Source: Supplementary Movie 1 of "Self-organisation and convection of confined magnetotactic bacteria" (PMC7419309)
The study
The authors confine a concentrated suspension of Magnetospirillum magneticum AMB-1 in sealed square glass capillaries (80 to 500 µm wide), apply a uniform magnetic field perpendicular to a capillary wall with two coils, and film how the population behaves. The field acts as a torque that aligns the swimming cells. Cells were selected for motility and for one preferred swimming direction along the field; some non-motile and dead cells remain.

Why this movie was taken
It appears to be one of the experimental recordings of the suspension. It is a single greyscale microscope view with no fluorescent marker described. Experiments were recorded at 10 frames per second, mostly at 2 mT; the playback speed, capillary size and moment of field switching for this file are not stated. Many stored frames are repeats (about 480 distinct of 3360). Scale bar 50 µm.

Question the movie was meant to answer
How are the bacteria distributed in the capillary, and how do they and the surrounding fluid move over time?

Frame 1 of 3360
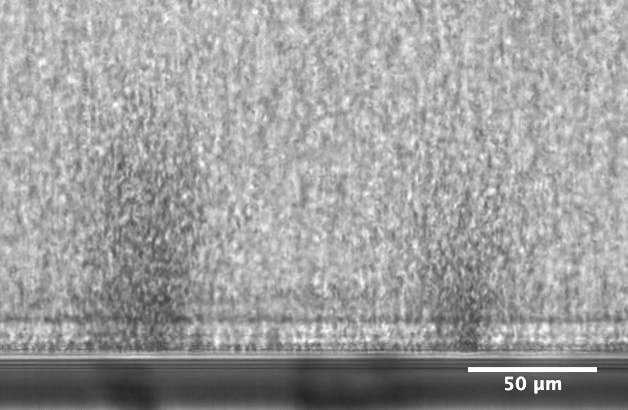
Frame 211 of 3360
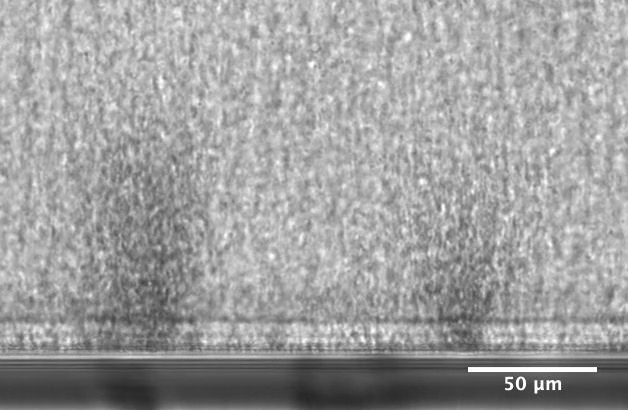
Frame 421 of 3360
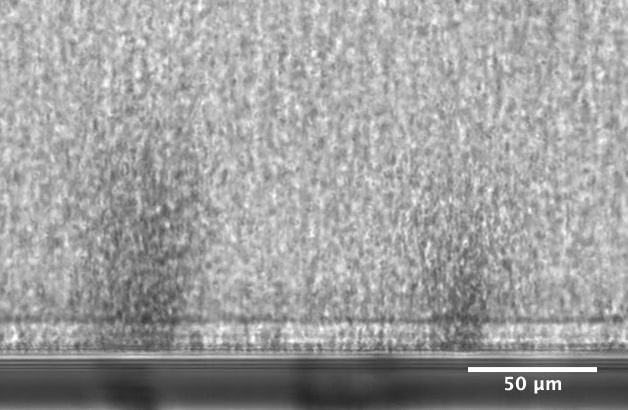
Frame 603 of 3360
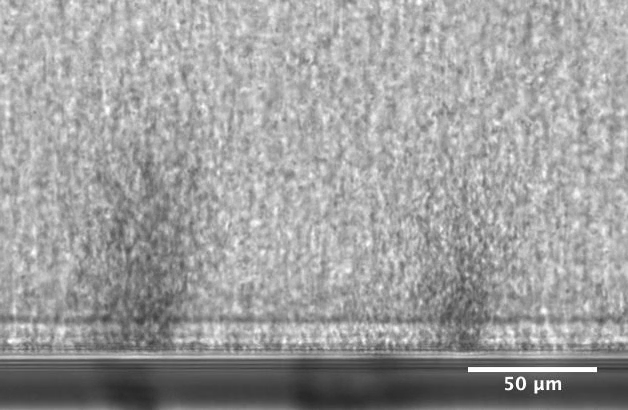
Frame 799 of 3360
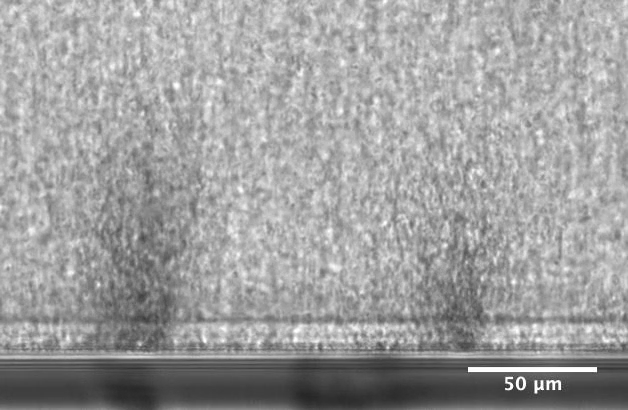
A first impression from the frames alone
Outward and returning grain move at nearly equal speeds, although swimming should make them very unequal. Seen in the notes' measurements: grain moves outward in plumes at about 1 to 3 µm/s and wallward between them at about 2 µm/s, if recorded images are 0.1 s apart. Established: wallward swimmers add their swimming speed to the return flow and subtract it from the outward flow; free AMB-1 swims at tens of µm/s (about 44 µm/s in the source cited in the notes). The two streams should therefore differ greatly. The near symmetry does not depend on the assumed time step. Inference: the trackable grain may be mainly non-motile or slow cells acting as passive tracers, fast cells may decorrelate between images, or swimming in the dense crowd may be strongly reduced.

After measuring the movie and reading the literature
Specks between plumes drift with the water
In one movie, the texture seen between bacterial plumes moves like idle cells carried by the water, with little sign of swimming at the paper's stated speeds, and the two streams look equally fast only when images further apart are compared.

The decisive test, labelled swimmers beside inert beads filmed fast, cannot be run on this movie. What follows concerns one capillary with two plumes.

The two streams are real. Plumes carry grain away from the wall at about 3 µm/s and the suspension between returns at about 1.6 µm/s, with an inferred 0.1 s between images.

Their near-equality is weaker than claimed. At the shortest gap and fine scale the plume is 1.7 to 2.4 times faster in 10 of 10 plume-blocks. Plume speed then falls as images further apart are compared, while the return speed does not change, so near-equality appears only at longer gaps. The authors' map of this movie is more unequal still, about 6 against 1-2 µm/s by eye. I could not reproduce their plume speed.

The paradox also assumes swimming at 44 µm/s, measured in another preparation. The paper gives about 4-10 µm/s here. If such swimmers made up even 10% of the return signal, the measured speed would depend on the gap by about 0.5 µm/s. That was seen in 3 of 3 injected windows and in 0 of 25 real window-blocks. A 5% component at 31 µm/s would also be seen. The return grain spreads sideways at about 0.4 µm²/s, near an inert cell's diffusion (established knowledge).

Two results limit this. Injected swimmers slower than 4 µm/s pass the test unnoticed. Grain spreads along the field 1.38 times more than across it, in 24 of 25 window-blocks, and more than my passive simulation by 0.6 s. Aligned elongated cells could explain that, as could slow swimming or flow that differs with depth. "Mostly inert or very slow cells" is therefore an inference, at 0.75. It is also what the authors state: non-motile cells reveal the flow, motile ones gather at the wall and in plumes.

Inside plumes, sideways spread is about double, in 10 of 10 plume-blocks. SM2 agrees in 4 of 6 blocks; in the other two, comparison windows contained further plumes, so they do not support it. Stirring by swimmers is possible but untested. Simulations of passive depth mixing and of mostly swimmers both make plume speed fall with the gap, and a half-swimmer mix does the reverse, so the cause stays open.

Verdict: streams confirmed, near-symmetry mostly a measurement effect, tracer explanation already in the paper. Low interest.

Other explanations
1) Fast swimmers are present but decorrelate: for 4-10 and 31 µm/s they would have been detected outside plumes at 10% and 5% of the signal. 44 µm/s itself was not injected. 0.1 outside plumes; open inside them.
2) Slow swimming in the crowd, below 4 µm/s: cannot be excluded outside plumes, because injected 0-2 and 1-4 µm/s cells hardly alter the lag test. 0.15.
3) Plume slow-down with lag: depth mixing of passive grain produces it (1.61 to 0.24 µm/s), and so does a mostly-swimmer mix (3.16 to 1.97); passive flow uniform in depth does not (5.81 to 5.80), and a half-swimmer mix goes the opposite way (2.37 to 5.99). Not decided. None of these reproduced the real values exactly.
4) Repeats, compression, fixed background: even spacing and similar results with and without background subtraction. Minor.

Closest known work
Nearest: PMC7419309 (source, opened). Same movie, flow map and tracer explanation; what is left is a check that the return grain lacks a 4-10 µm/s component, the lag dependence, and the dispersion difference.
PMC6457493 (opened, passages): differential dynamic microscopy separates swimming from diffusing sperm and reports that swimmers enhance the motion of non-swimmers. Same logic; other cells, no plumes.
PMC11293504 (opened, passages): AMB-1 at 44.0 ± 13.6 µm/s in growth medium; a different preparation.
PMC11509676 and PMC12806025: search openings only, not opened (passive colloids among motile bacteria; bacterial bioconvection plumes).

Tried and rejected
Needed but impossible here: separate labelled motile cells and beads, faster imaging, a killed-cell control. Direct look at the stored repeats failed, since only kept frames are shown. Filters and background subtraction did not restore near-equality at lag 1, and small-window PIV did not recover the authors' 6 µm/s (medians 2.7-2.9). Lag decay could not separate swimmers from depth mixing. The lag test proved blind to swimmers below 4 µm/s. SM2 phase-based plume speeds were inconsistent in sign because its step is too long. SM2 plume dispersion failed in 2 of 6 blocks. Six literature searches gave no closer match.

